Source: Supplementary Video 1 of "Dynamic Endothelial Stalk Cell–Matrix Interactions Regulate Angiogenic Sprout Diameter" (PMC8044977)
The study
The authors grow human umbilical vein endothelial cells (HUVECs) as a hollow parent vessel inside a collagen I hydrogel on a microfluidic chip. A gradient of a chemoattractant makes cells invade the gel as multicellular sprouts, and the authors ask how soluble and matrix cues affect sprout shape.

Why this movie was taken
It is part of the basic description of sprouts and the matrix around them, with no inhibitor added. Sprouts were cultured in 250 nM S1P (chemoattractant) and 50 ng/ml PMA (a pro-angiogenic factor) in 3 mg/ml collagen, a small fraction of it fluorescently labelled. Three stacked panels show the same field: transmitted light (top), fluorescent collagen in red (middle) and the merge (bottom). The cells carry no stated fluorescent marker. Confocal microscope, single z-slices according to the matching figure. Imaging began after 48 h of sprouting, one image every 20 min for 8 h; printed clock 0 to 480 min. Scale bar 50 µm.

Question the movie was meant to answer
Over several hours, what do the outline of a sprout and the collagen around it do, and is there any relation between the two?

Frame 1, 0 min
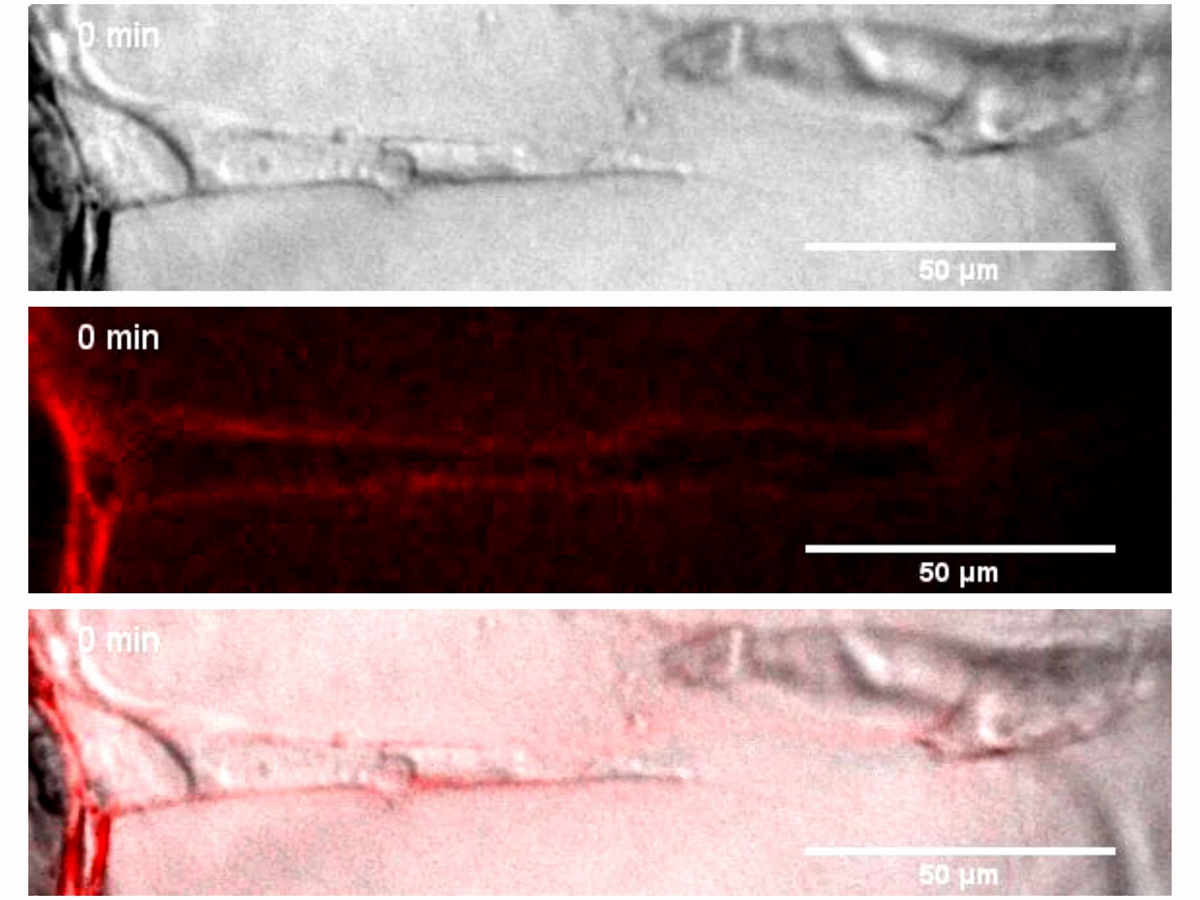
The system is a human endothelial sprout that has invaded collagen I from its parent vessel, whose wall lies at the left edge. S1P gives the cells direction, while PMA, known to activate protein kinase C, promotes invasion. In such sprouts generally, leading cells pull on fibres through integrins and actomyosin and open a path with membrane-bound proteases, while followers stay joined through cadherin junctions. The cells are unlabelled, so transmitted light gives their outline and labelled collagen reports the matrix. The movie asks whether the two change together.

After 48 h the sprout is already established. It is broad at its base, where a curved boundary could be a cell border or the edge of a lumen, and it tapers to a thin process nearly 100 µm from the vessel. Collagen is enriched along the vessel wall and in two thin lines flanking the sprout, with a dim lane between them where the cells probably exclude matrix. The gel has therefore been remodelled, but pulling, outward pushing or fibre alignment could each produce this. The lane continues past the visible process toward a second cell group, so the sprout may continue out of focus, or the lane may be a path already opened. One slice cannot settle which.

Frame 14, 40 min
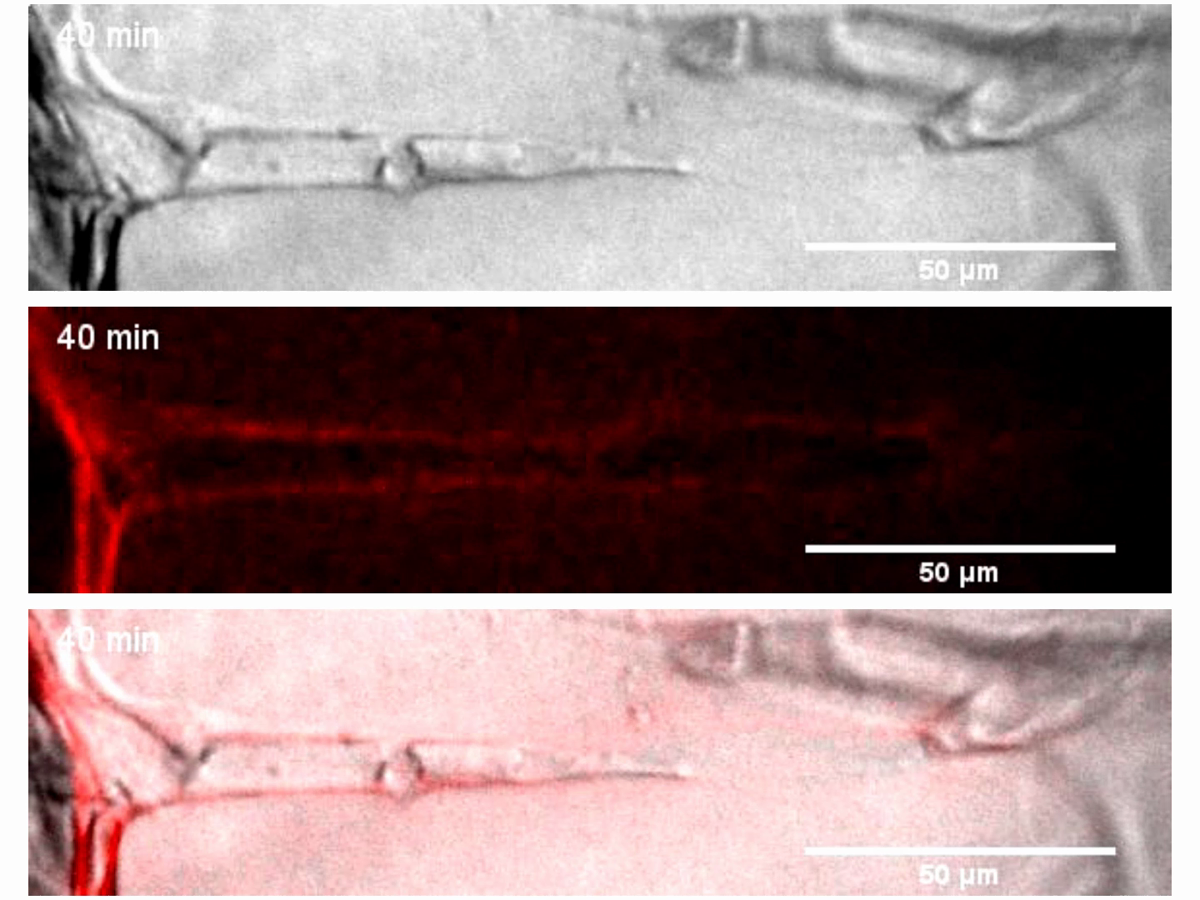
The sprout holds its length while its stalk and base are remodelled: the tip stays in nearly the same place, so there is no net invasion in 40 min. The curved boundary near the base becomes a more angular, forked one meeting both edges, and the stalk beyond it turns into a straighter tube-like segment. This could be a junction or lumen edge rearranging under tension, but sharper focus may account for some of it, as the distant cells also look clearer.

The collagen lines keep flanking the stalk, and the lane between them stays about 8.7 µm wide along the stalk's near half. Farther along, beyond the rounded body, the upper line straightens with the cell edge and shifts outward by about 1 µm; the gel above moves roughly half that much the same way, so only part of the shift is local to the sprout. At the base, the collagen-rich vessel wall moves 1–2 µm toward the sprout, but landmarks in the gel also move up to 1 µm in that direction. A shared shift of the field, or distal cells drawing the gel their way, therefore explains part of it, and pulling by the sprout on the wall is not shown.

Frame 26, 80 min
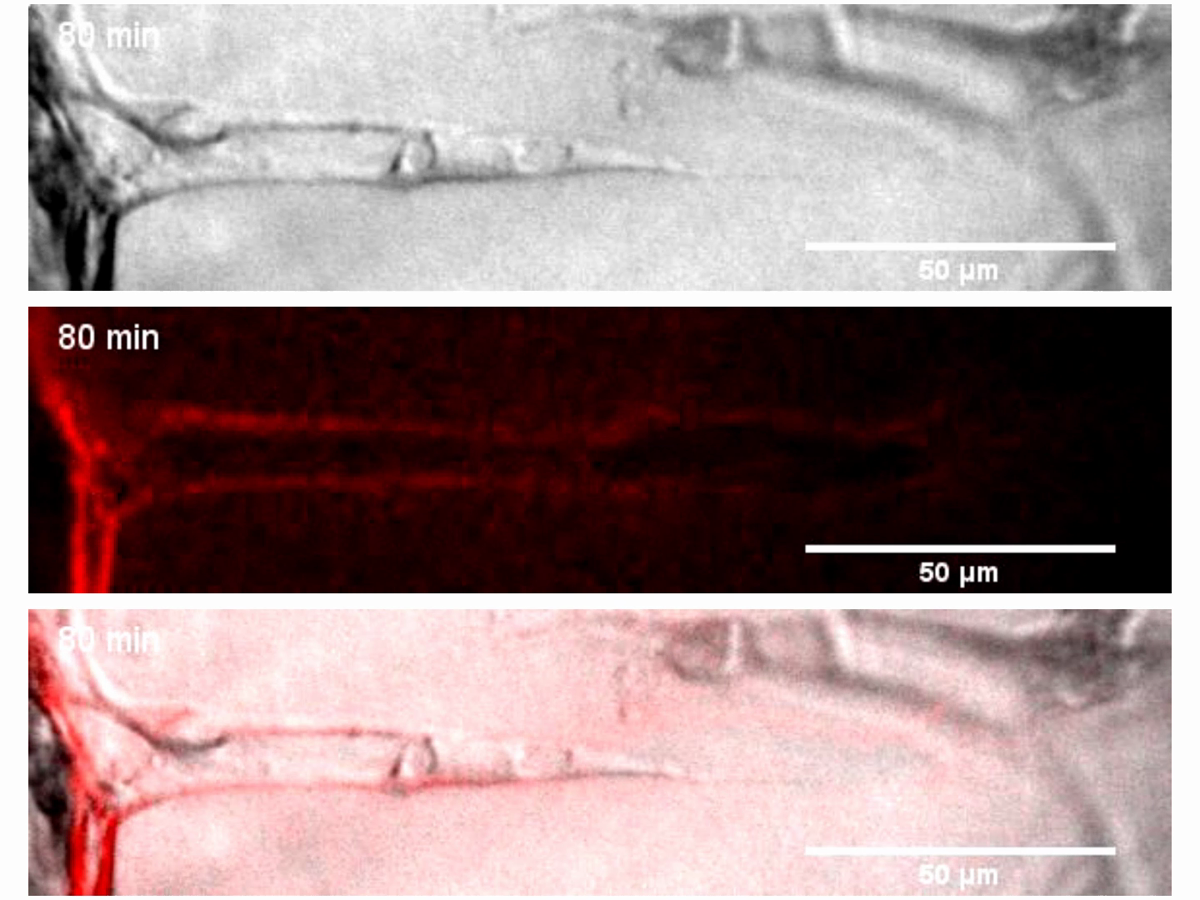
The sprout is rearranging its interior while its visible main tip stays in place, and the distal cells let go of their hold in this slice. The partition near the sprout's base still spans the stalk at 60 min, with rounded vesicle-like profiles behind it. By 80 min it no longer crosses, leaving a hooked edge on the upper side and an open-looking path from base to stalk. Junction remodelling or joining of lumen spaces could do this, but so could the partition leaving the slice. Farther along, the rounded body becomes slanted and moves about 2 µm tipward.

At 60 min a hair-thin process runs from the tip to the distal cells, supporting continuity over the idea of an empty path. By 80 min it is fainter and the distal cells' lower protrusion is gone. The distal gel, which had drifted about 1 µm away from the vessel, falls back about 1.5 µm toward it in the same 20 min, more than the gel beside the stalk. This fits a protrusion retracting and releasing pulled matrix, as described in other endothelial sprouts (PMC4763258), though a depth change could hide the protrusion too.

Around the thread, the collagen-poor lane becomes slightly wider and clearer, its upper border bowing outward. Along the stalk beyond the base, cell edges and collagen lines lie within about 1 µm of each other. The vessel wall does not keep moving sproutward.

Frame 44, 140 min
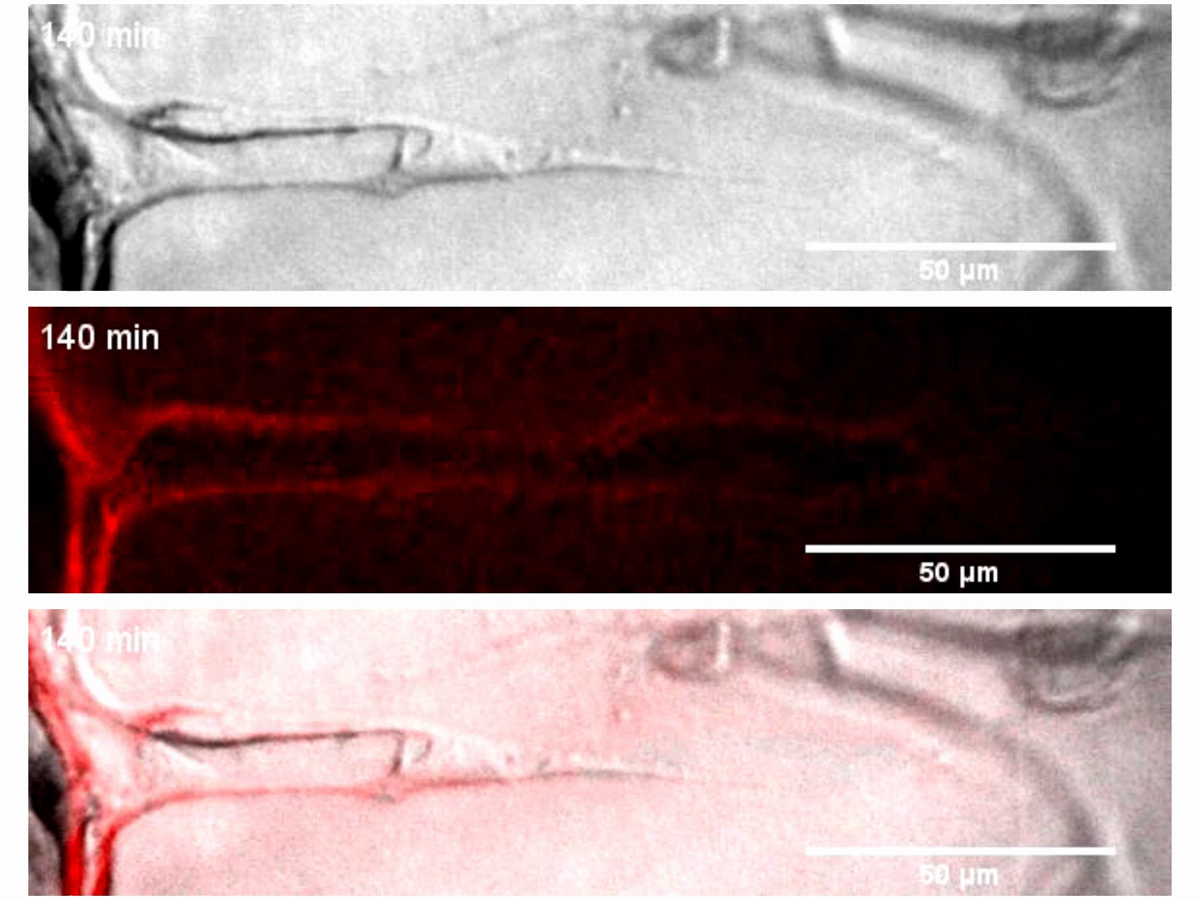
The sprout still gains no visible length, but its stalk changes shape and the collagen lane around it begins to widen. The lane between the two collagen lines, about 8.7 µm wide midway along the near stalk until 80 min, reaches about 10.4 µm by 140 min. Matrix pushed aside, pulled outward or degraded at its inner face could all do this, as could a change in slice depth.

The rounded body partway along opens progressively into a hook on a partition that spans the stalk at 140 min, probably a cell-cell border or the edge of an internal space. Where it meets the lower edge, the stalk keeps an outward bulge of 1–2 µm. The collagen line is only blurred there at 100–120 min but bends clearly over the same spot at 140 min. This local match suggests matrix attached to, or pushed by, the cell surface.

On the upper side the match loosens: the dark edge sags while the collagen line moves outward, so the gap between them grows from about 1 to 2.6 µm. That edge may therefore lie inside the sprout. At the base, the collagen line extends in a curve down toward the vessel wall, outlining a narrower neck. A faint oblique line returns across part of the base, weakening the earlier idea that lumen spaces had joined.

Beyond the tip, the collagen-poor lane persists although the thread fades, so matrix outlines can outlast visible processes.

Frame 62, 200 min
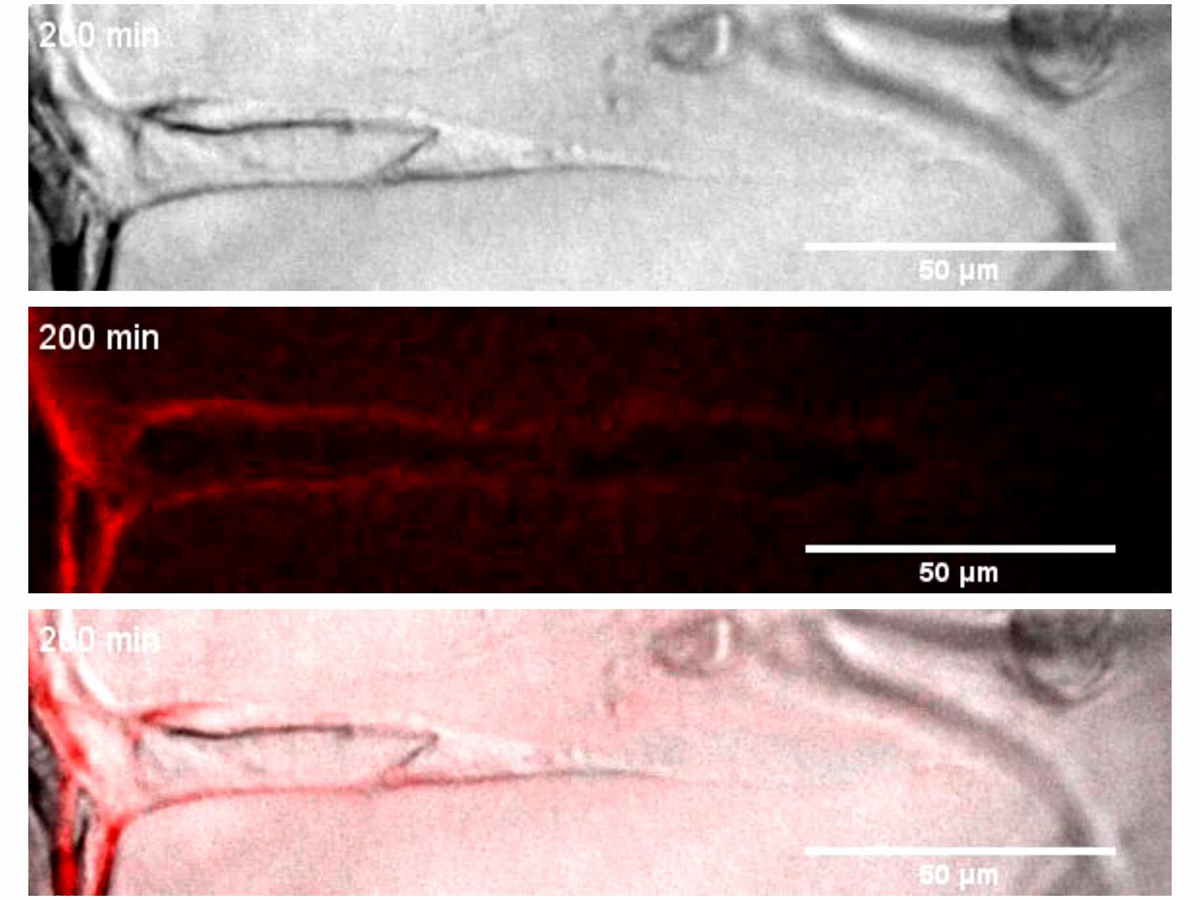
The sprout keeps remodelling a cell border inside its stalk while its tip holds position. The upper end of the partition slides 5–6 µm tipward while its lower end stays nearly fixed, so the upright wall becomes oblique, and by 180 min its hook has merged with the upper edge. A sheared cell-cell junction, or an advancing follower cell held at one side, would fit, since such borders can slide without the sprout lengthening. An expanding lumen could look similar. A thin line also sharpens across the base, suggesting a second border there, though it may have entered the slice.

The matrix follows again. The bulge on the lower edge flattens and the collagen bend beside it smooths by 180 min, suggesting a largely elastic response. On the opposite side, the sagging edge and the collagen line both move outward by 1.2–1.7 µm. The gel above moves about 0.6 µm the same way, so roughly 1 µm or less of this is local. The collagen lane widens a little further, to about 11 µm. This fits pushing by the stalk better than inward pulling here, but degradation or a depth change could also widen the lane, and the frames cannot show which moved first.

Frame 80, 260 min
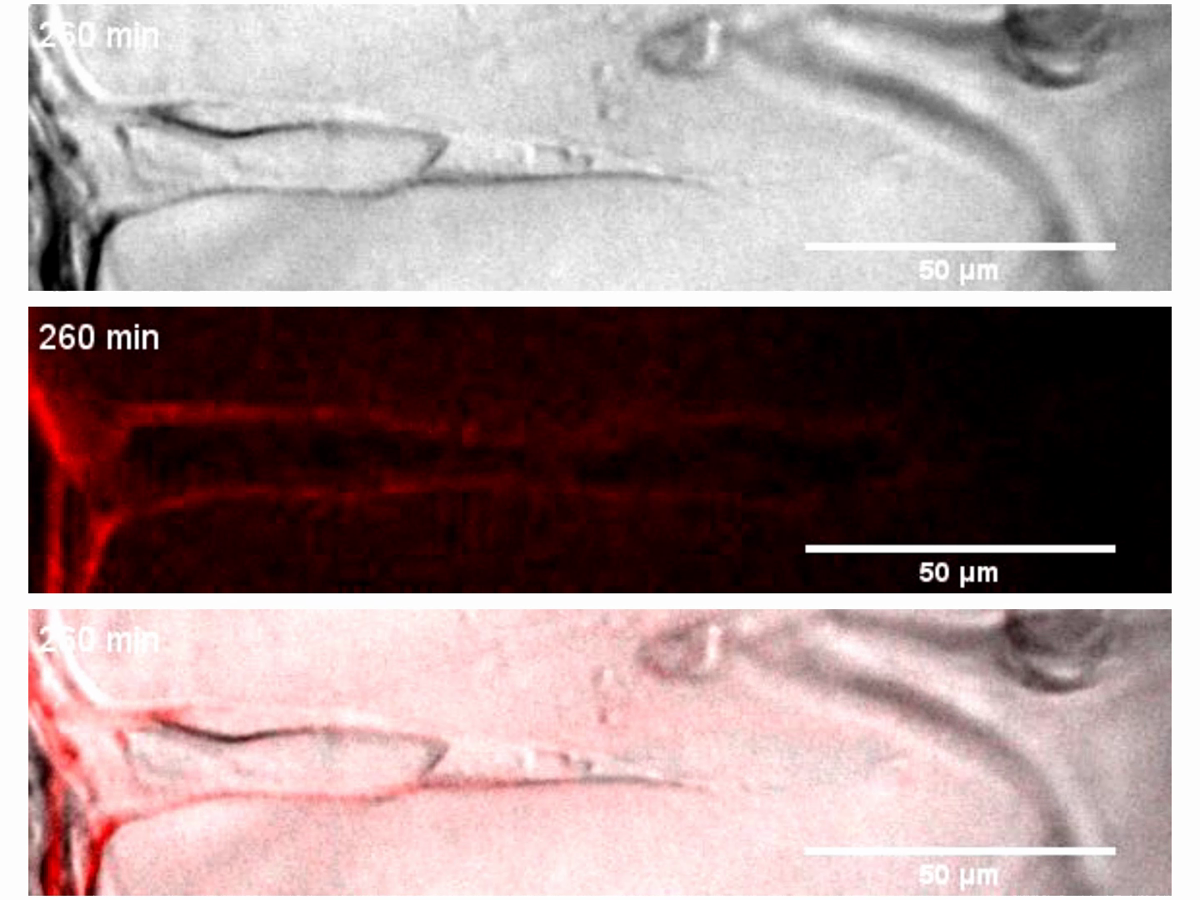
The sprout now gains a little length as its internal border advances and its collagen lane widens. The partition's upper end stays nearly fixed through 220 min; by 240 min its lower contact has begun sliding tipward, leaving it about 5 µm farther along at 260 min. A rounded front bulges there, consistent with a follower cell advancing along the tip cell, or an expanding lumen. The two ends have now moved in turn, upper first and lower second. The tip process also extends roughly 5 µm, though fading into focus may add to that. Nearby gel landmarks shift vesselward, so drift does not explain this gain.

Behind the partition, the stalk's lower edge and the collagen beside it both move outward by about 1 µm between 200 and 260 min, while the gel beneath hardly moves in that direction. The lane there reaches about 12 µm, so outline and matrix expand together on this side.

At the base, diffuse collagen fills the wedge beside the vessel wall, bounded by an oblique edge matching the line in the cell image. This border may therefore be a cell-matrix interface rather than a second junction. The upper collagen line loses its hump and straightens, lying about 4 µm outside the inward-bowed dark edge near the base. That edge is probably internal, so using its outward shift as evidence for pushing was unsafe.

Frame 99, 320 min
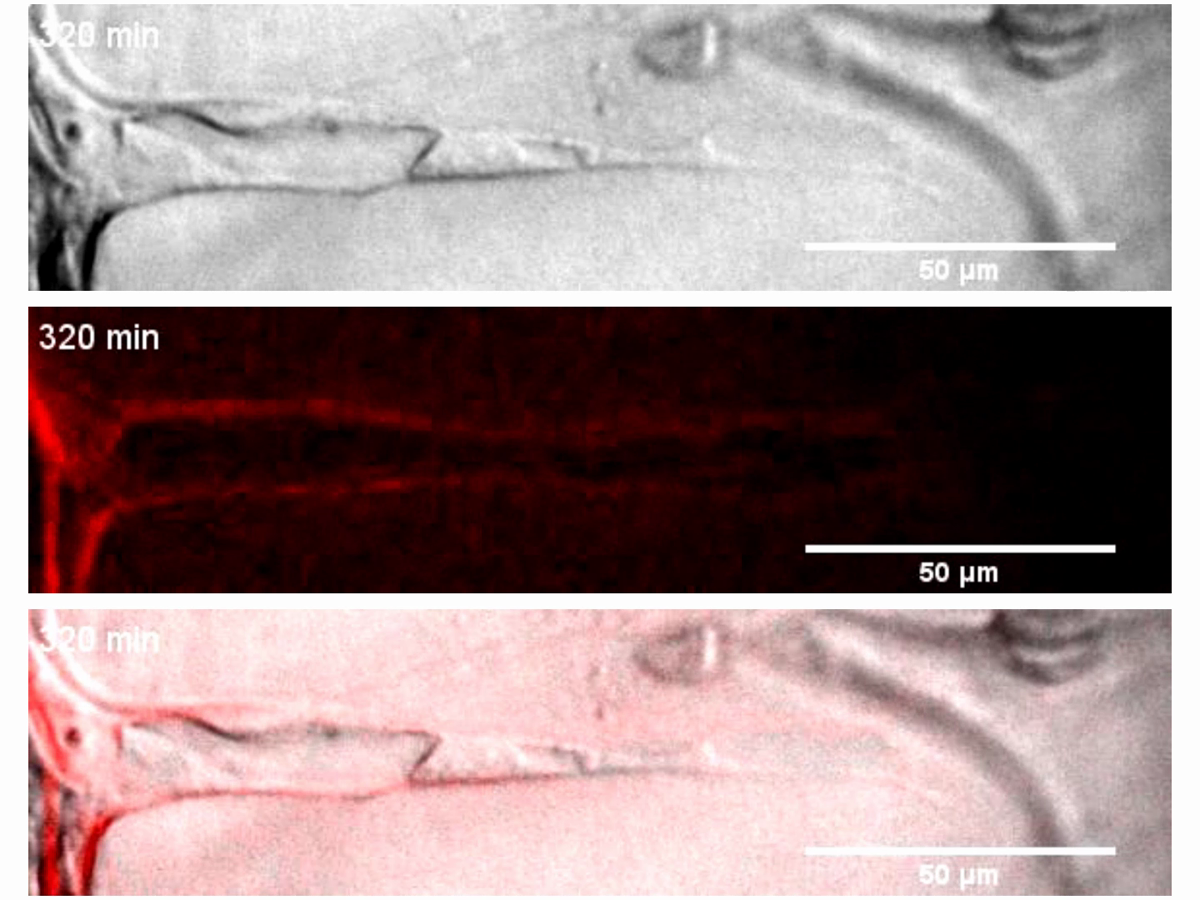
The sprout shifts from advancing its internal border to reshaping its tip cell, while the collagen lane around its near stalk reaches about 13 µm. The partition's rounded front stops and sharpens into an oblique Z. Its upper contact falls back about 1 µm, close to the gel shift, whereas its lower contact drops back 2–3 µm by 300 min and partly recovers by 320 min. A cell-cell junction under changing tension fits this, and the stall weakens my earlier picture of a follower cell or lumen advancing steadily.

Beyond it, a second step-like border develops near the tip by 300–320 min, perhaps another cell contact or a membrane fold. The fine process can be traced about 8 µm farther, with a faint separate stretch beyond, though focus may contribute.

Around this distal segment the lane narrows by about 2 µm. Its lower border moves inward beside the tip cell from 280 min, and its upper border moves inward farther out by 320 min. Contractile pulling or elastic recoil around a thinning process would explain that. The near stalk does the opposite: its upper collagen line moves outward by about 1 µm although the dark edge below it does not, which supports that edge being internal. The coupling is also inexact on the lower side, where the stalk's angular corner has only a shallower bend in the collagen.

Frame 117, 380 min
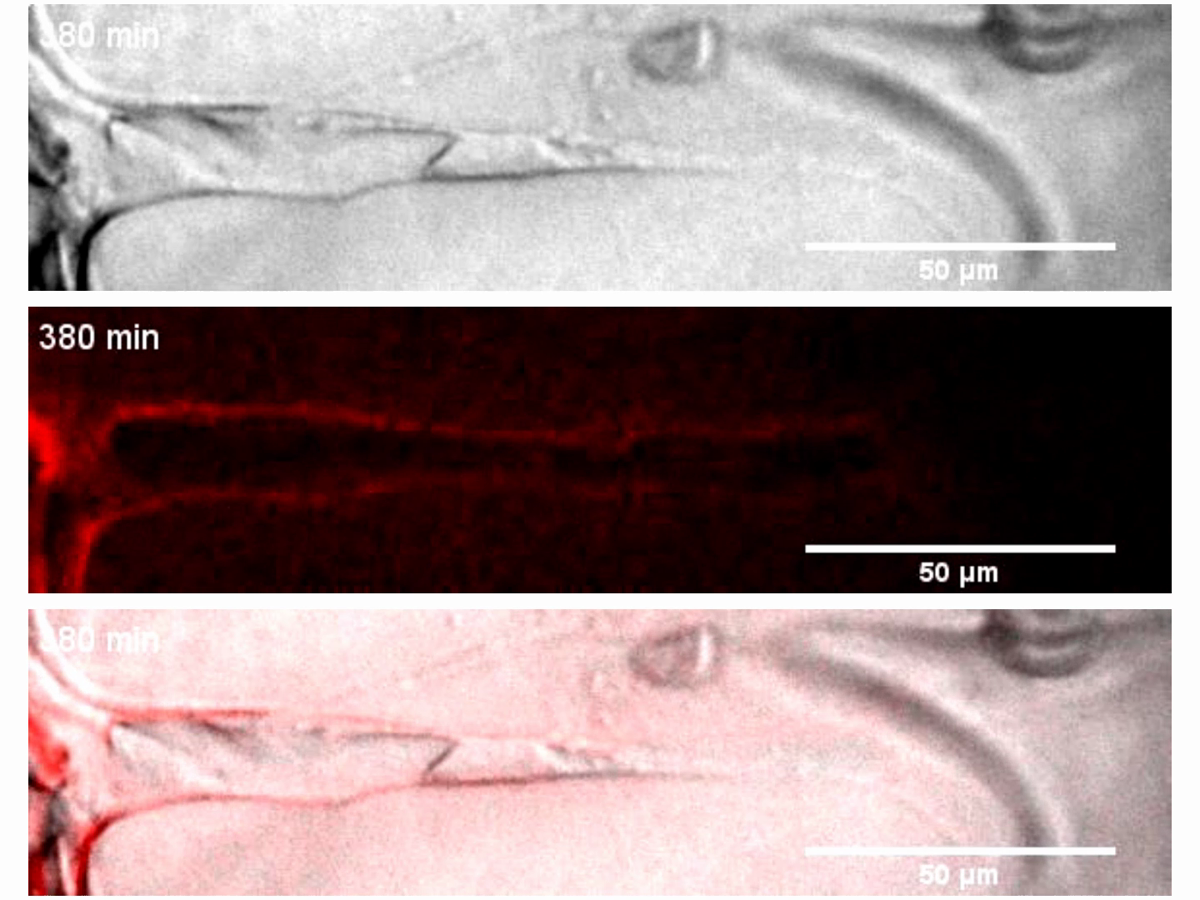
The sprout's internal border advances again while its outer length stays put. The partition keeps its oblique shape but both ends move about 2 µm tipward, mostly after 340 min, although gel landmarks and the vessel wall shift about 1 µm the other way. The whole border has therefore slid roughly 3 µm along the stalk, reviving the idea of an advancing follower cell or expanding lumen; the 320-min stall was a pause. The fine tip process gains nothing, and the step near it breaks into oblique folds.

Near the base, the sagging inner edge fragments while a straight border sharpens above it, directly along the collagen line. This supports the sag being internal, perhaps a junction or membrane fold being remodelled or leaving the slice.

The collagen lane along the near stalk stops widening and stays at about 13 µm. The lower edge's corner stays behind the partition, and collagen now shows a slight step there, close to the cell's own step, so the local match is good. By 360 min the lane has a blunter end at the base and the wall's collagen is rearranged, abruptly enough that a depth change may contribute.

